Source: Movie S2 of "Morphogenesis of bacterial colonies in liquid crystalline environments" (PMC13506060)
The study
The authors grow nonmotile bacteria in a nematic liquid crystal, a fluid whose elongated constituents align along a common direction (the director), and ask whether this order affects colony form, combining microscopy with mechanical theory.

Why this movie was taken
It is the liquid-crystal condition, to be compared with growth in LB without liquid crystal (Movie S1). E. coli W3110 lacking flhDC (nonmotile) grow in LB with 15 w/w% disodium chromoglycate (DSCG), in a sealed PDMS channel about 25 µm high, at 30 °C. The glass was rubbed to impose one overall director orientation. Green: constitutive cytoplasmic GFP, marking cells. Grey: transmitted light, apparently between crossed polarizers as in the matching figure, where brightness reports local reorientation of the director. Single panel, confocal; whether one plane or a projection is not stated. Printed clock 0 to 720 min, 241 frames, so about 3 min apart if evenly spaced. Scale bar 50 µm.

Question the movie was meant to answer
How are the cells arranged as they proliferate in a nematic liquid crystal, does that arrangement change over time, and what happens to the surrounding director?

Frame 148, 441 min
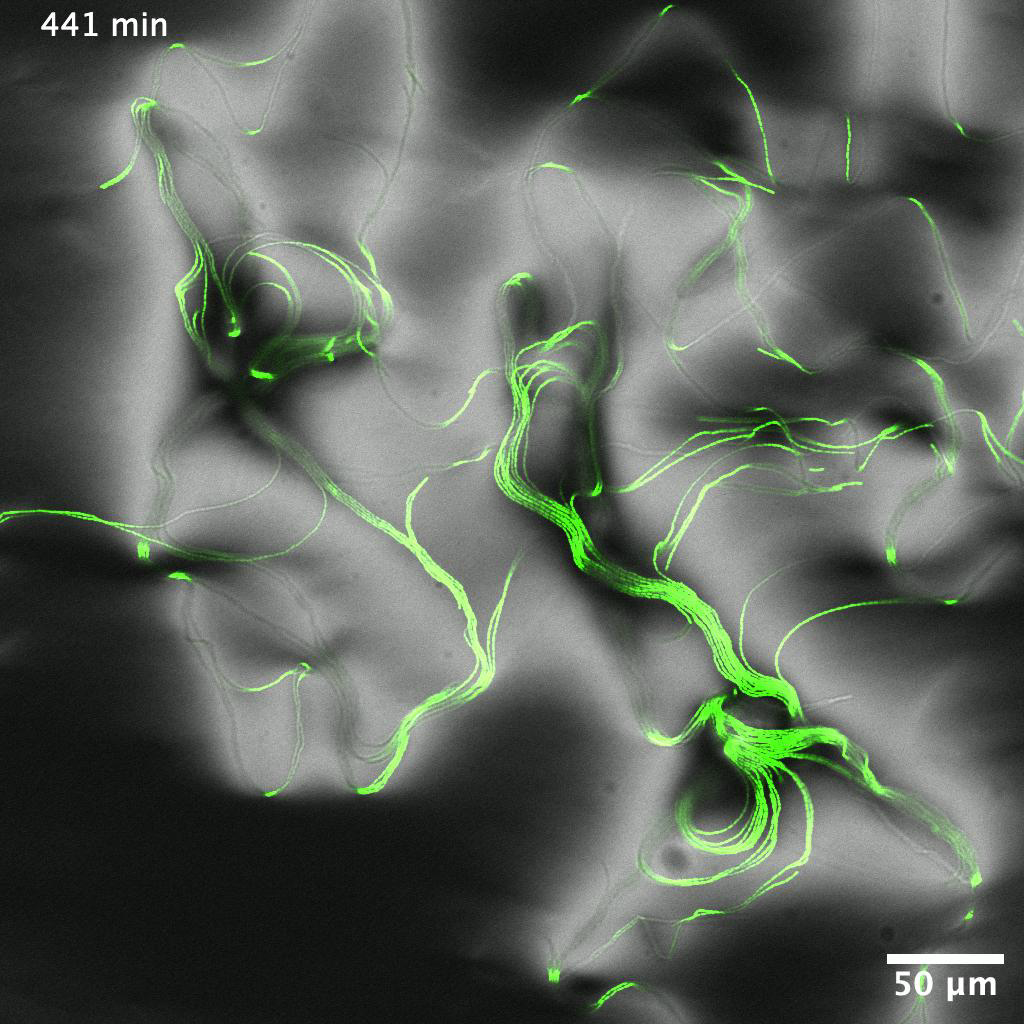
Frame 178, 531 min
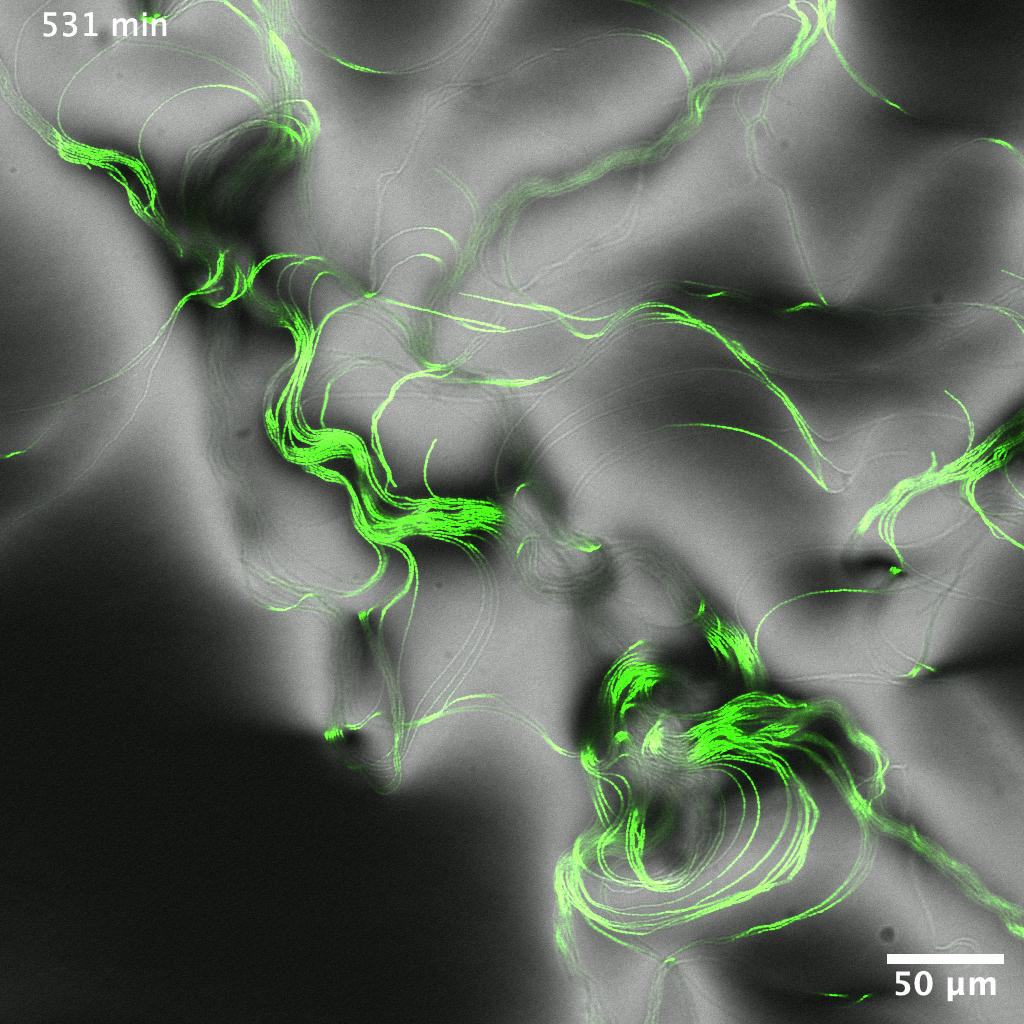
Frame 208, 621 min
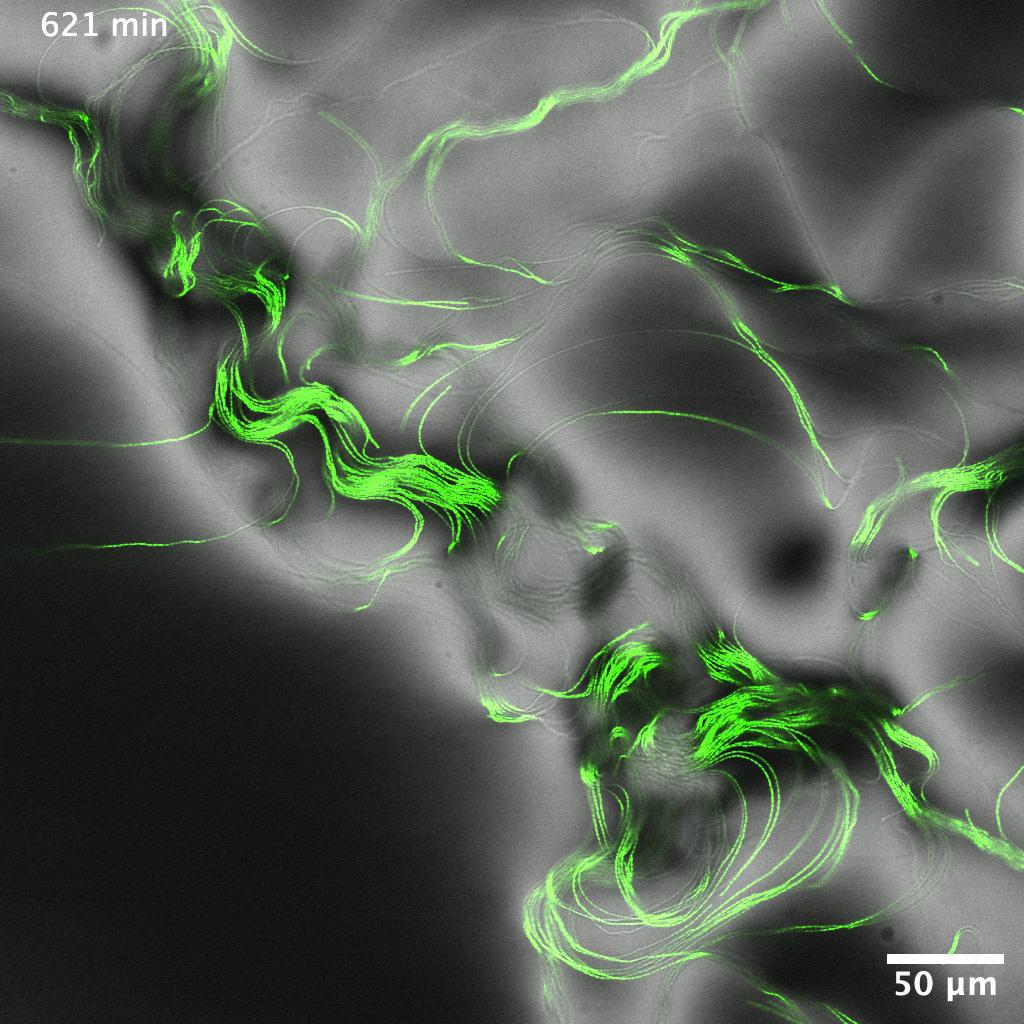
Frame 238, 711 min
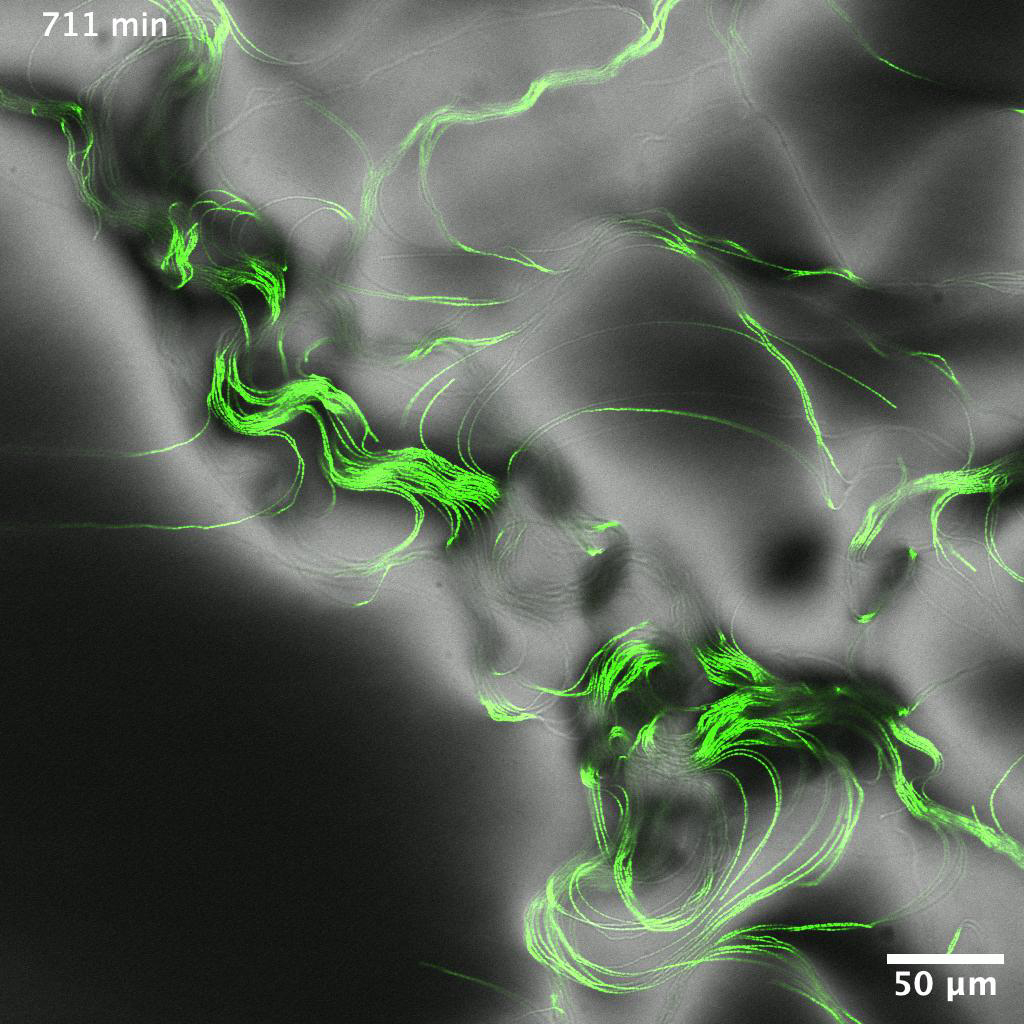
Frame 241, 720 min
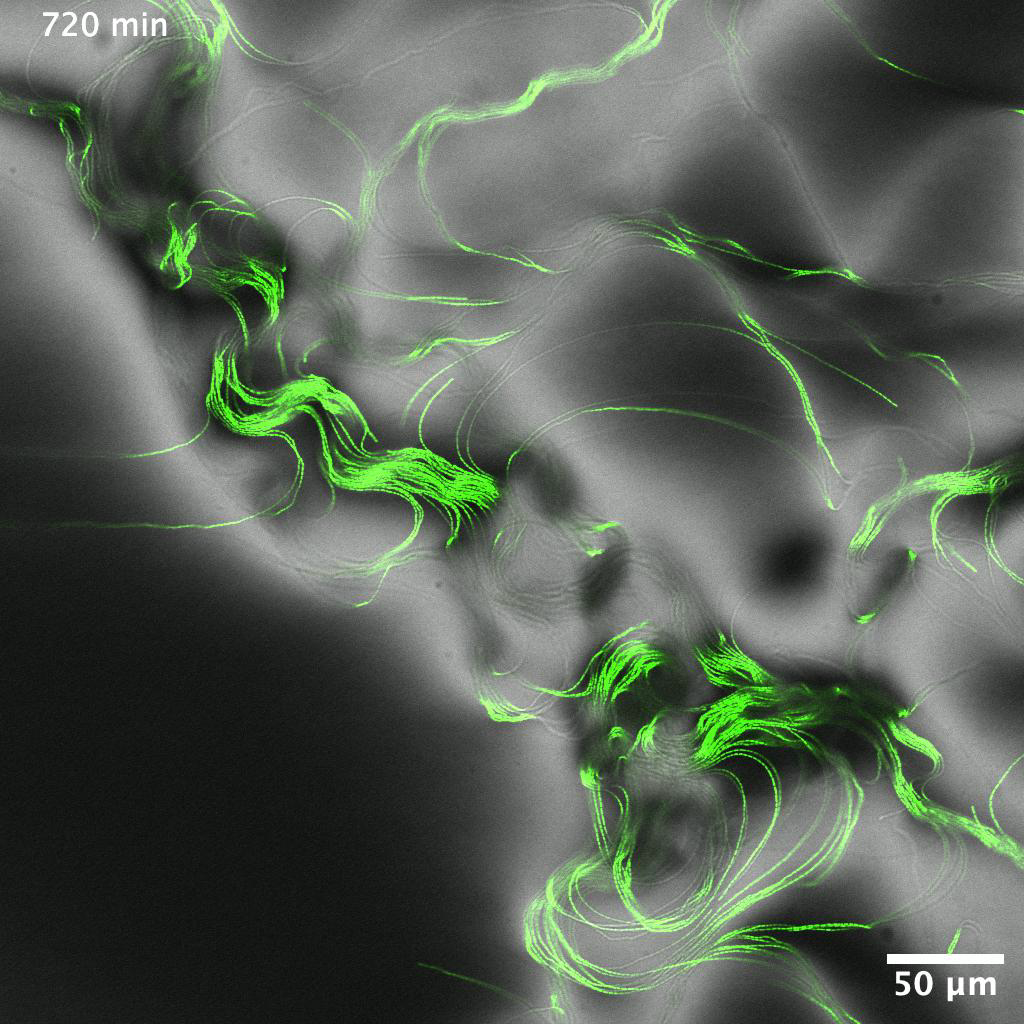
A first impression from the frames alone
A dark island remains in the bright nematic after the strand there disappears. Seen: at 534-555 min a GFP strand crosses a tapered dark patch. By 576 min the strand is no longer visible there, and the patch has become a rounded dark spot roughly 25-30 µm across, about the channel height. It keeps its place and size to 720 min with no GFP in it. Two smaller dark ovals beside nearby loops also persist. Inference: the spot could be an island that relaxed to the rubbed director, a closed twist wall or disclination loop, a patch with the director along the optical axis, or a DSCG-poor isotropic pocket. The last three would be director or phase structures outlasting the strand that made them, which would qualify the notes' claim that distortions need cells to hold them.

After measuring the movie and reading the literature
Dark spot has out-of-focus bacterial chains beside it
One round dark spot does persist in the bright liquid crystal, but faint out-of-focus bacterial chains still run up to it on both sides, so this single example does not show a structure that outlasts the cells.

What holds the dark spot cannot be settled from this movie: it needs rotated polarizers and a z-stack, and my test of strand continuity through the core failed. All statements concern one main spot in one movie.

When E. coli chains buckle in a rubbed DSCG nematic they turn the surrounding director, and crossed polarizers show turned regions as bright. The reader saw one round dark spot in a bright region and thought the strand there had gone.

Seen: the spot is real. A dark taper separates from a strand tip as a loop of the right-hand cable slides past in frames 187-189. It rounds up by frame 192 and stays about 30 by 26 µm, moving about 2 µm, to frame 241. Its centre is as dark as undisturbed nematic, and brightness rises smoothly over more than 20 µm with no inner ring.

Also seen: the strands did not demonstrably go. In 3 of 3 long averages of transmitted light, two faint arched lines reach the spot from the left and leave on the right. Automatic detection finds at least one line on both sides in 5 of 8 time bins, and all four in only 1; it also misses strands that are visible. Green signal at these lines equals background, so missing GFP does not show missing cells. Chains can arch away from a wall in the paper's own reconstructions.

Inferred: the spot is most simply a patch with the director along the rubbing direction, near the flat tops of chains that bound or cross it (about 60%). An in-focus strand met the same dark zone earlier, and the spot forms as growth and optical change slow.

Against this: the zone brightened to 44-52 in frames 175-182 before darkening again; other regions kept changing after frame 200 while the spot stayed; steep parts of the arches are bright, which suggests twist through the depth; and an isolated dark minimum needs something to hold it. A closed twist domain or disclination loop therefore remains open (20%). A vertical director is possible; an isotropic pocket is unlikely given published interfaces of 4-8.5 µm, measured in a thinner cell.

Other movies lack a polarized channel. One smaller oval also persists with strands across or beside it.

The source paper reports director reorientation and three-dimensional chains but, in what I read, not this spot; its main figures could not be opened. The movie does not show that director distortions outlast cells, so interest is low.

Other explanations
1. Closed twist wall, twist-reversal domain or disclination loop: 20%. For: isolated spot stable for about 150 min, bright steep limbs suggesting twist, low DSCG twist constant quoted in the paper. Against: no inner ring or sharp line. Needs polarizer rotation, not possible here.
2. Director along the optical axis: 8%. For: dark at any polarizer angle, width near channel depth. Against: nothing in the images requires it; no direct test.
3. DSCG-poor isotropic pocket: 4%. For: dark and round. Against: brightness rises gradually over more than 20 µm, against 4-8.5 µm interfaces for published DSCG inclusions, though those were in a 4.5 µm cell, so the comparison is not exact for 25 µm.
4. Defocused clump or debris: 2%. Against: formed continuously from a moving taper.
5. Splice or focus jump: 1%. Against: kymographs change over several frames. 
Other or mixed: 5%.

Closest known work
Nearest opened: PMC13506060 (source). Same movie; reports director reorientation around buckled chains and three-dimensional chains. Left as new: only the description of one persistent enclosed dark spot, with no established mechanism.
PMC5413957 (opened, targeted passages): DSCG disclinations and isotropic inclusions by LC-PolScope; same material, no growing cells, interfaces 4-8.5 µm instead of a smooth >20 µm gradient.
PMC13367829 (opened, targeted passages): isotropic droplets nucleating at defects in Sunset Yellow; different material, no cells.
PMC10774319 and PMC4560794 (abstract openings only): twist structures in chromonics under flow or in cylinders; different geometry.
Papers on living liquid crystals were not found in the searchable set.

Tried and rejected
Automatic ridge tracing with held-out frames left the visible ridges, so its tangent and brightness numbers were discarded. Core peak search did not beat its rotated control. The flank detector missed lines seen by eye, including 2 of 3 bins before frame 188 on the right. A scan for enclosed dark regions with little GFP, sampled every 9 min, found many small ones earlier, mostly short-lived; two locations persisted from frame 189 to 240. GFP was dropped as a test for cells because its compressed floor hides out-of-focus strands. The argument that the whole field froze was narrowed to slowing, since other regions kept changing.

